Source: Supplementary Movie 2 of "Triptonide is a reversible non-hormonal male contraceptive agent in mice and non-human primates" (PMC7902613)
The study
The authors give triptonide, a compound purified from the Chinese herb Tripterygium wilfordii, by mouth to adult male mice and cynomolgus monkeys, and examine sperm, testes, hormones, general health and fertility during and after dosing.

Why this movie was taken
It is part of the basic tests in mice. It shows sperm collected from the epididymis of C57BL/6J males (8-12 weeks old at the start) that received one oral dose of triptonide per day, 0.8 mg per kg body weight, for 4 weeks. Supplementary Movie 1 is the companion control, from males given vehicle only (4% DMSO in PBS). The movie is a single greyscale transmitted-light view, apparently phase contrast, although the paper does not state the optics. No fluorescent marker is described, so brightness is not a reporter signal. No clock or scale bar is visible, and the frame interval and pixel size are not given. The file has 224 frames.

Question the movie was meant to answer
What do epididymal sperm from treated males look like, and how, if at all, do they move?

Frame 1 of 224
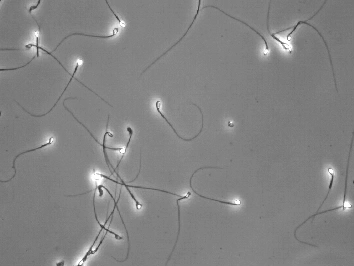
These are mature mouse sperm, released from the epididymis into fluid. Each should carry a hook-shaped head with condensed DNA and an acrosome, a neck that anchors the flagellum, a midpiece wrapped in mitochondria, and a long, tapering principal piece. In normal sperm, dynein motors slide the axoneme's microtubule doublets, using ATP from midpiece respiration and principal-piece glycolysis, and bending waves push the cell forward. Late spermatids assemble this structure in the testis and shed most of their cytoplasm; epididymal transit then confers the capacity to swim. The movie asks whether four weeks of daily triptonide leaves that form and motility intact.

The treated males still deliver sperm with full-length flagella, so tail elongation has evidently not been abolished. Many heads, however, look like compact, refractile knobs or small loops rather than open hooks, and several cells turn sharply near the head, one of them kinking almost at a right angle. This suggests heads folded back at the neck or midpiece, perhaps with retained cytoplasm, as in mice lacking the spermatid protein SPEM1. Edge-on heads and overlapping tails could mimic some of this. Curved tails in a single frame cannot tell us whether the axonemes are beating.

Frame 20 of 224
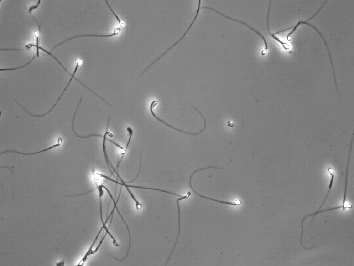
Some of these sperm still have working axonemes, but the beating gains them almost no distance. A sperm whose head stays fixed near the central tangle throws its flagellum from side to side and returns to nearly the same shape about every 13 frames. Another at upper left cycles in roughly 10. Repeating bends of this kind need active dynein and ATP, so drift cannot explain them. The free sperm near the left edge undulates and creeps forward by only about a head length, while the curled central sperm flexes and swings its head almost in place. The sperm beside the sharply kinked cell is active only in its distal half: its midpiece and proximal tail stay put while a small bend forms past mid-tail and runs to the tip.

Many of the others, including the sharply kinked cell, do not move at all. They could be dead, energy-depleted or structurally locked. The heads that stay put while their tails beat are probably stuck to the glass, which would hide any ability to swim. In the creeping cell the looped head sits at an angle to the midpiece, which probably adds drag and misdirects thrust.

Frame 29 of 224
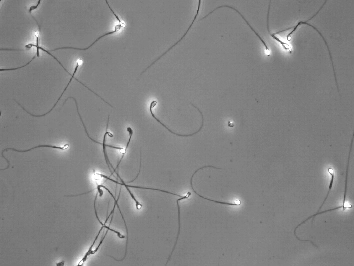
The beating sperm build bends near the head and pass them down the flagellum, so their axonemes still coordinate dynein activity along the tail. In the tethered cell beside the tangle, one bend runs distally, tightens into a small hook at the thin tip and disappears, while an opposite bend follows it and a new one forms near the midpiece. This alternation indicates that dyneins on opposing sides of the axoneme still take turns. The free cell at the left also sends a bend to its tail tip, yet again gains only about a head length.

The earlier note undercounted active cells: one at upper right swings its head as an arched bend moves along its tail and leaves the proximal part straight, another at lower right bends mainly its distal tail, and a cell in the lower tangle flexes. The upper-right head changes from open loop to compact knob, probably by rolling, so knobs alone are weak evidence of deformity. The sharply kinked cell stays rigid.

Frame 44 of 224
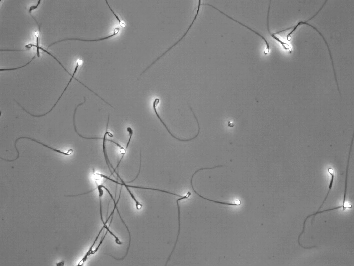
The active axonemes keep cycling without visibly fading, so energy supply and dynein switching last through this stretch, yet almost none of that work becomes travel. The tethered sperm beside the tangle returns to its starting shape after about 12 frames. The upper-left cell does so after 8 or 9, slightly faster than I noted earlier, so the two flagella keep separate rhythms.

The free sperm at the left completes more than one beat but ends less than a head length ahead. Its head alternates between a compact knob and a hook set steeply against the midpiece, probably by rolling or rocking at the neck. A persistent angle there would turn thrust into wobble, though intermittent sticking to the glass could also hold it back.

The curled central sperm rocks while its tail stays bowed to the same side. That suggests a strongly asymmetric beat, or a structural bias that dynein activity cannot reverse. The sharply kinked cell remains rigid.

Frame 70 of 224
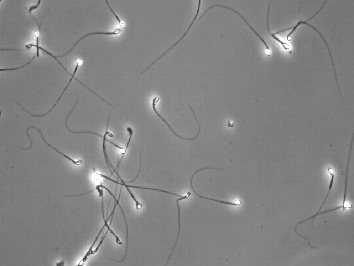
The free sperm at the left does turn its beat into travel, but very inefficiently: about three beats carry it roughly one and a half head lengths toward the tangle, on a path that veers as its midpiece swings round. Its wave still runs to the tail tip, so the loss is probably in how thrust is directed. Its head stays cocked to the same side of the midpiece whenever the hook is clear, which weakens my suggestion of rolling and favours a lasting bend at the neck. Drag from the glass remains possible.

In the lower tangle, one sperm bows its flagellum outward, passes the bend up around the bright clump, then recovers over about 26 frames, while its head swings about the crossing point. The tethered sperm repeats every 13 frames. The slower cell's axoneme may be weaker, or loaded by entangled neighbours.

The curled cell beats steadily, sending a bend down its bowed tail about every 7 frames while its head swings, yet it goes nowhere. The sharply kinked cell stays rigid.

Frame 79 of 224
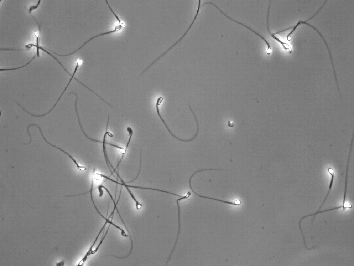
The active flagella differ in where they bend and how fast, so there is no single motility defect here. At lower right, one sperm keeps its midpiece and proximal tail nearly fixed while its distal tail folds and opens about every 5 to 6 frames, the fastest rhythm so far. Its distal dyneins clearly work. The proximal part may be stuck to the glass or abnormally stiff; in mice lacking sperm calcineurin, the midpiece is likewise inflexible and motility is poor (PMC8536318).

The free sperm at the left completes about one beat in 9 frames and gains slightly less than a head length, veering toward the clump.

In the lower tangle, the slow sperm bows its flagellum outward while its head swings the other way. A neighbour's tail bulges before that head reaches it, and the bulge then moves toward the neighbour's tail tip, so it is probably beating on its own, although the head touches it by the end.

The curled cell passes a bend from its midpiece along the bowed tail. Its distal part sweeps by most of a head length, so it is not pinned, and the cell flexes along its whole length without travelling.

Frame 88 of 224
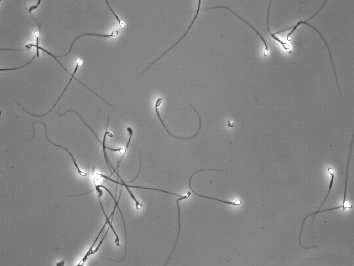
The free sperm spends much of its beat recoiling rather than advancing. As a bend runs down its flagellum, the head holds station or slips slightly back, then moves forward only late in the cycle. One beat of about 9 frames gains roughly half a head length, with the head still cocked to the same side. This fits thrust misdirected by a bent neck, though glass drag could add to it.

At upper left, the beating cell's head swings clear of a motionless neighbour's head, so this cell pivots rather than being rigidly fixed. It may be adhering to the neighbour or the glass.

In the lower tangle, the slow sperm passes its bow distally: within about 5 frames the bend slides off the proximal tail and round the clump's far side, while the head swings back and the part behind it straightens. That is a travelling wave rather than a simple release, and the axoneme is probably driving it, although the clump may guide it.

The lower-right distal tail keeps its 5-to-6-frame rhythm. The curled cell's swings shrink to about half their earlier size, so its drive, or its freedom to move, is falling. The kinked cell stays rigid.

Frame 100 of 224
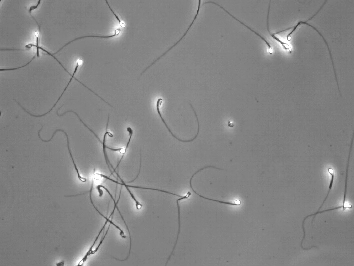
The slow sperm in the lower tangle starts a new bend about 20 frames after the last, so its flagellum is cycling rather than twitching. It stays nearly straight until about frame 91; a bow then forms at the crossing point, deepens, and by frame 100 has moved up beside the clump as the head swings about a head length the other way. The neighbour's tail begins to bulge at frame 91, before that head arrives, and the bulge travels toward its own tip, so this is probably an independent beat rather than a push.

The free sperm repeats its wave after about 8 frames yet shifts only about half a head length per beat. Its cocked head now slides past the clump rather than into it, so thrust and heading remain mismatched.

The tethered cell repeats after 12 frames and the lower-right tail in 5 to 6, so both rhythms are holding. At upper right, an arched bend moves along the tail to its tip and leaves the proximal flagellum straight, a slow travelling wave. The kinked cell stays rigid.

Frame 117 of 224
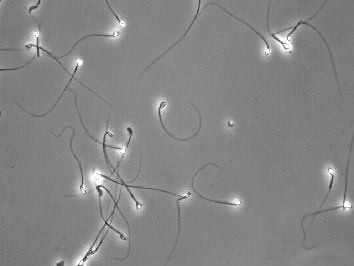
The free sperm advances in steps, and two beats of 8 to 9 frames carry it only about one head length past the clump. Its head moves forward briefly, then holds station while the next bend travels down the flagellum, so much of each beat gives little net thrust. By the end, its head points more nearly along the midpiece than at any time in this stretch. The neck angle may therefore flex within the beat, although the hook never changes sides, so a one-sided bend there remains likely.

In the lower tangle, the slow sperm's bow slides round the clump's far side, and its flagellum is nearly straight by frame 106. Its head then swings back within about 7 frames as a new, shallow bow forms at the crossing point, and there the cell pauses. The bend is passed along the tail, so slow stretching of a neighbour followed by elastic recoil is not needed to explain it.

At upper right, a fresh arch appears by frame 109, so that axoneme goes on starting waves. The curled cell's bow rounds out with its tail tip almost still. The lower-right rhythm stays near 6 frames; the kinked cell remains rigid.

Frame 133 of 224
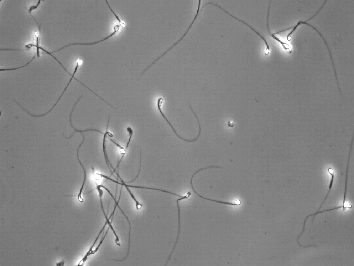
The free sperm keeps a strikingly regular axonemal rhythm, repeating its flagellar shapes about every 8 frames, yet two beats carry it only about one head length past the clump. Its head barely moves while the deep bend forms, then advances late in the beat. It looks cocked during that bend and nearly in line with the midpiece when the tail-tip hook appears, so the angle varies within each beat. This further weakens a locked neck; a flexible neck or slight rocking would fit, and either could waste thrust.

The slow sperm in the lower tangle stays bowed, head almost still, until about frame 125. The bow then slides up to the clump and round it, and the proximal flagellum is straight by frame 132 as the head swings. Delayed dynein switching could cause the hold, as could neighbours restraining it; the sliding bend shows that the wave still propagates once it starts.

The curled cell straightens near its head, leaving a tighter bend farther down, but never reverses its bow, which supports a one-sided beat. The tethered cell now cycles in about 11 frames, and the lower-right tail in 5 to 6. The kinked cell stays rigid.

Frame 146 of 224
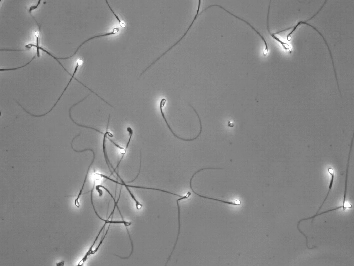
The slow sperm in the lower tangle spends this whole interval building one bend, the deepest so far. Its flagellum bows outward just beyond the crossing point and toward the clump while its head swings steadily for more than two head lengths without reversing. The thick segment behind the head, about the right length for the midpiece, stays nearly straight during this swing and turns like a rod, so the bend is concentrated just beyond it, where it crosses its neighbours. A stiff midpiece would explain this, but those flagella could simply act as a fulcrum. The bow began forming about 20 frames after the previous one, within the cell's usual spacing, so it is probably the next beat of the same slow rhythm.

The free sperm repeats its shape after about 9 frames. Its head holds or slips slightly back while the proximal bend deepens, then steps forward as that region straightens and head and midpiece align. It still nets less than one head length.

The curled cell rounds its bow again without reversing it. The kinked cell stays rigid.

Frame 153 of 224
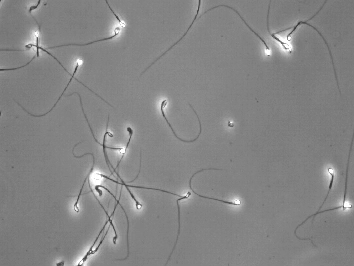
The slow sperm in the lower tangle now passes its deep bend down the flagellum. After a brief pause the bow slides up and round the clump's far side over about 6 frames, leaving a gentle curve, and its head swings back about two head lengths. As it does so, the midpiece curves visibly just behind the head, so it is not a rigid rod; the straightness seen while the bend was building owes more to timing, or to the crossing flagella acting as a fulcrum, than to fixed stiffness. As the head leaves, the neighbour's tail moves inward distally but bulges outward nearer its own head. A push or recoil does not easily explain that, so the neighbour is probably bending actively.

The free sperm's head holds station while its midpiece curves sharply, then jumps forward about half a head length as that region straightens. The beat is almost complete in 7 frames, its familiar hold-and-step pattern. The upper-left cell unbends its whole flagellum without leaving its neighbour, work that yields no travel. The kinked cell stays rigid.

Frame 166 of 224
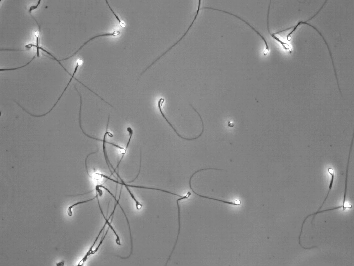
The neighbour beside the slow sperm in the lower tangle is bending its own flagellum. Its tail bulges sharply outward near mid-length just as the slow sperm's head swings away from it, and the bulge then travels toward the tail tip over about 7 frames. A push from that head should not produce such timing, so active dynein bending is much the likelier cause, though other crossing flagella may still pull on it.

The slow sperm goes on straightening until about frame 157, so its last bend took roughly 10 frames to clear the proximal tail. A new, shallower bow then forms within about 7 and its head pauses, so the depth of its bends varies from beat to beat.

The free sperm holds station while its midpiece curves, then steps forward as it straightens, gaining about one head length. Its flagellum still runs along the clump's edge, so contact there may add drag. The tethered cell repeats in about 11 frames; the kinked cell stays rigid.

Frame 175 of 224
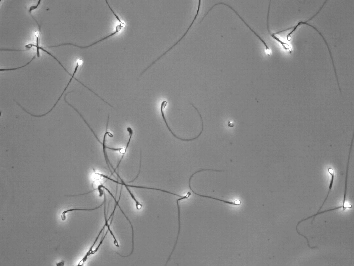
The free sperm makes one forward step, then stalls as its next bend builds. Its head advances about a head length between frames 167 and 171, while the midpiece straightens and lines up with the head. It then holds station as the flagellum curves deeply the other way and the head looks cocked again. Thrust still comes in only part of the beat.

In the lower tangle, the slow sperm's head scarcely moves, yet its flagellum beyond the crossing point shifts sideways just as the free sperm's bend reaches the same spot. The free sperm may be pushing it, so not all of this cell's bending need be its own.

The tethered cell carries a broad bend outward until it becomes a tip hook, while an opposite bend forms at its midpiece. The upper-right sperm also moves its curve from proximal to distal tail, continuing its slow wave. The upper-left cell swings its head against its neighbour's. The kinked cell stays rigid.

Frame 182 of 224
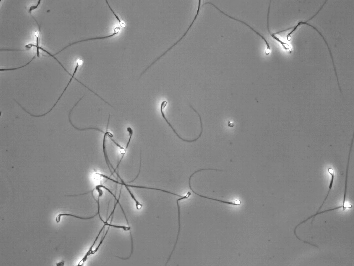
The slow sperm in the lower tangle is building a bend again, and this time the free sperm cannot simply be pushing it. Its midpiece turns like a rod about the crossing point and its head swings outward over about 6 frames, while the flagellum near the clump bows toward the free sperm. A push would bow it away, so active dynein bending is likelier than the pushing I suggested last time. The neighbour's tail does not bulge as the slow sperm's head reaches it but flattens slightly, which again favours active bending there.

The free sperm advances about one head length by frame 179, as its midpiece straightens, then slips back roughly a third of that as its next bend deepens and its head cocks, so recoil cancels part of each thrust.

The tethered cell loses its tip hook while an opposite bend spreads from its midpiece. At upper right, a fresh bend forms near the head, so that slow axoneme is still initiating waves. The kinked cell stays rigid.

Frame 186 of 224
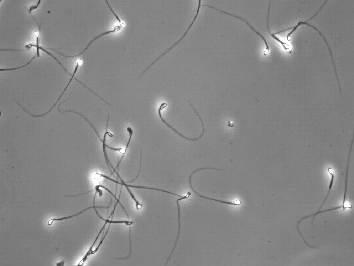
The free sperm is in the productive part of its beat. As the bend that ran along the clump slides down its flagellum and shrinks to a small hook at the tip, the midpiece straightens, the head swings into line with it, and the cell advances about one head length, away from the tangle. Its tail still lies across the slow sperm's flagellum, so contact drag remains possible.

The slow sperm continues building its bend: its rod-like midpiece turns, swinging the head about half a head length, and its flagellum bows further toward the free sperm. That tail now crosses the bow and might drag it outward, so my case for active bending is less secure than I put it. The neighbour's curve tightens near its tail tip, supporting a travelling wave of its own.

The tethered cell forms a new midpiece bend while the older, opposite one nears its tip. The upper-left axoneme deepens a mid-tail bend within 4 frames, without travel. The kinked cell stays rigid.

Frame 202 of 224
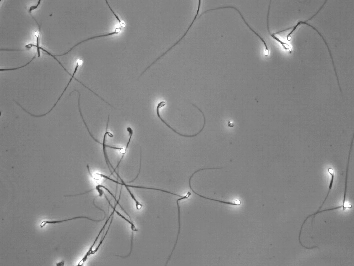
The slow sperm in the lower tangle propagates a full bending wave. Its bow first tightens toward the clump, then slides down the flagellum around the clump's far side and, by about frame 199, reaches the tip, which emerges beyond it. As the bend leaves, the midpiece curves just behind the head and then straightens again by about frame 200, so this segment can flex. The bend moves past the point where the free sperm's tail crosses, so dragging by that tail cannot be the main cause. The axoneme probably passes dynein activity along its length, only slowly, although contact with the clump may guide the bend.

The free sperm completes two beats of about 8 frames and nets only about one head length. Its head slips back slightly as each new bend deepens, then steps forward.

At upper right, the bend seen starting near the head has grown and moved toward the tail tip, confirming a slow travelling wave. The curled cell narrows and reopens its bow without reversing it, and the tethered cell keeps its 11-frame rhythm. The kinked cell stays rigid.

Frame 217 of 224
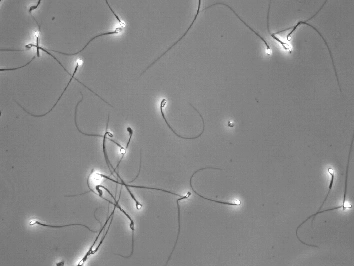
The slow sperm in the lower tangle sends another bend along its flagellum. The bow forms just beyond the midpiece and, by frame 217, wraps the clump's far side, as the head and midpiece swing round steeply. The free sperm's tail now lies below this curve and is pulling away, so a self-generated dynein wave looks more secure, although the clump may still shape it.

The free sperm holds station until about frame 207, steps forward by 209, then holds and steps again by 217. Each step comes as the midpiece straightens into line with the head, and two beats net about one head length. Its gain has not improved as its tail clears the tangle, so contact there was probably not the main brake.

Other rhythms change. The upper-right flagellum returns to a flat-topped arch after about 13 frames, against some 17 to 24 earlier, so its beat has quickened. The lower-right distal tail fades the other way: its sweep falls to about half its earlier size and its folds blunt, from failing drive or contact with the glass. The curled cell narrows and reopens its one-sided bow, and the kinked cell stays rigid.

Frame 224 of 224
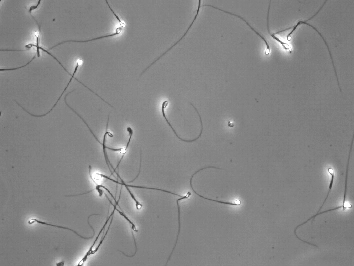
The free sperm spends this last beat losing nearly all the ground it gains. As a deep bend forms behind the midpiece, its head slips back over about 4 frames, visibly cocked, and it recovers only at the end, when the bend has passed into a tail-tip hook and head and midpiece align. It nets a small fraction of a head length, less than usual, although one beat is a short sample.

The slow sperm's bend slides round the clump and its tip emerges beyond, about 25 frames after it last did so and in line with the 20-to-27-frame spacing of most of its earlier bends. A self-sustained rhythm at roughly half the tethered cell's rate fits far better than chance pushing. The tethered and upper-left flagella also pass bends distally, and the lower-right tail folds more fully again; the curled cell keeps its one-sided bow, and the kinked cell stays rigid.

Overall, some axonemes remain powered and coordinated, but none here swims efficiently and many cells never beat. Poor thrust direction, perhaps from bent heads or necks, is likely; adhesion contributes, and blaming triptonide requires the vehicle control.

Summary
A mouse sperm swims when dyneins, fuelled by ATP, slide axonemal microtubules and send bends down the flagellum, with head and neck aligned so that the thrust carries the cell forward. Here about nine cells bend actively, so these axonemes stay powered and coordinated, but their rhythms range from 5–6 frames (distal tail, lower right) to mostly 20–27 (the slow cell in the lower tangle, whose bends slide round the clump throughout). The tethered cell repeats every 11–13 frames, yet its head never leaves its spot. Not all drive is steady: the curled cell beats about every 8 frames until frame 75 and then weakens for some 100 frames, the lower-right tail fades near frames 200–215, and the upper-right cell quickens.

Only one sperm clearly travels. It beats about every 8 frames, holding or slipping back as each bend forms and stepping forward as its midpiece straightens. It heads toward the tangle by frame 79, passes alongside it by 133, and has turned away by 182. By frame 224 it has covered only a little more than one of its own lengths, along a path that turns through nearly half a circle. The curled cell flexes to one side only, while many others, including the sharply kinked cell, stay still.

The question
Largely answered for this field. Epididymal sperm from treated males have full-length tails, but many heads look compact, looped or set at an angle, and one cell is sharply kinked near its head (frames 1–224). Many never move, and most active cells beat in place. The one traveller gains on average about half a head length per beat on a turning path (frames 1, 79, 133, 182, 224), so useful forward motility is close to absent. In the vehicle control (Movie 1), most heads are open, dark hooks, many flagella throw large bends along their whole length, and a few cells travel; one crosses half the field at about twice this traveller's distance per frame, if scale and frame rate match. Many control heads also stick, so adhesion alone does not mark treatment. Head folding is probable but unproven, because edge-on views can mimic it at this magnification. One field per group without a time scale gives neither speeds nor proportions.

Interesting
First, the travelling sperm keeps turning the same way, its head stays cocked to the opposite side, outside the turn, and the hook never changes sides. The curled cell's bow never reverses either. Both suggest asymmetric bending without full rolling. I am confident of the turn and the fixed side, less so of the cause, which could be a bent neck, calcium-driven asymmetry or the glass surface. Tracking in 3D away from surfaces, with calcium imaging, would separate these.

Second, two cells bend mainly their distal tails: the lower-right cell and the sperm beside the kinked cell hold the midpiece nearly fixed. A stiff midpiece, as in sperm lacking calcineurin (PMC8536318), is possible. Confidence is low, since adhesion could do the same, and the slow cell's midpiece, rod-like while a bend builds, visibly curves at frames 150–153 and 192–196. Non-stick chambers and micropipette bending would test it.

Third, the traveller's head is cocked while the bend forms and nearly aligned when it advances, so its neck may flex within a one-sided bend rather than be locked. Confidence is moderate, because slight rocking could explain the changing angle. High-speed, high-magnification imaging, then electron microscopy of the neck and any retained cytoplasm, would decide.

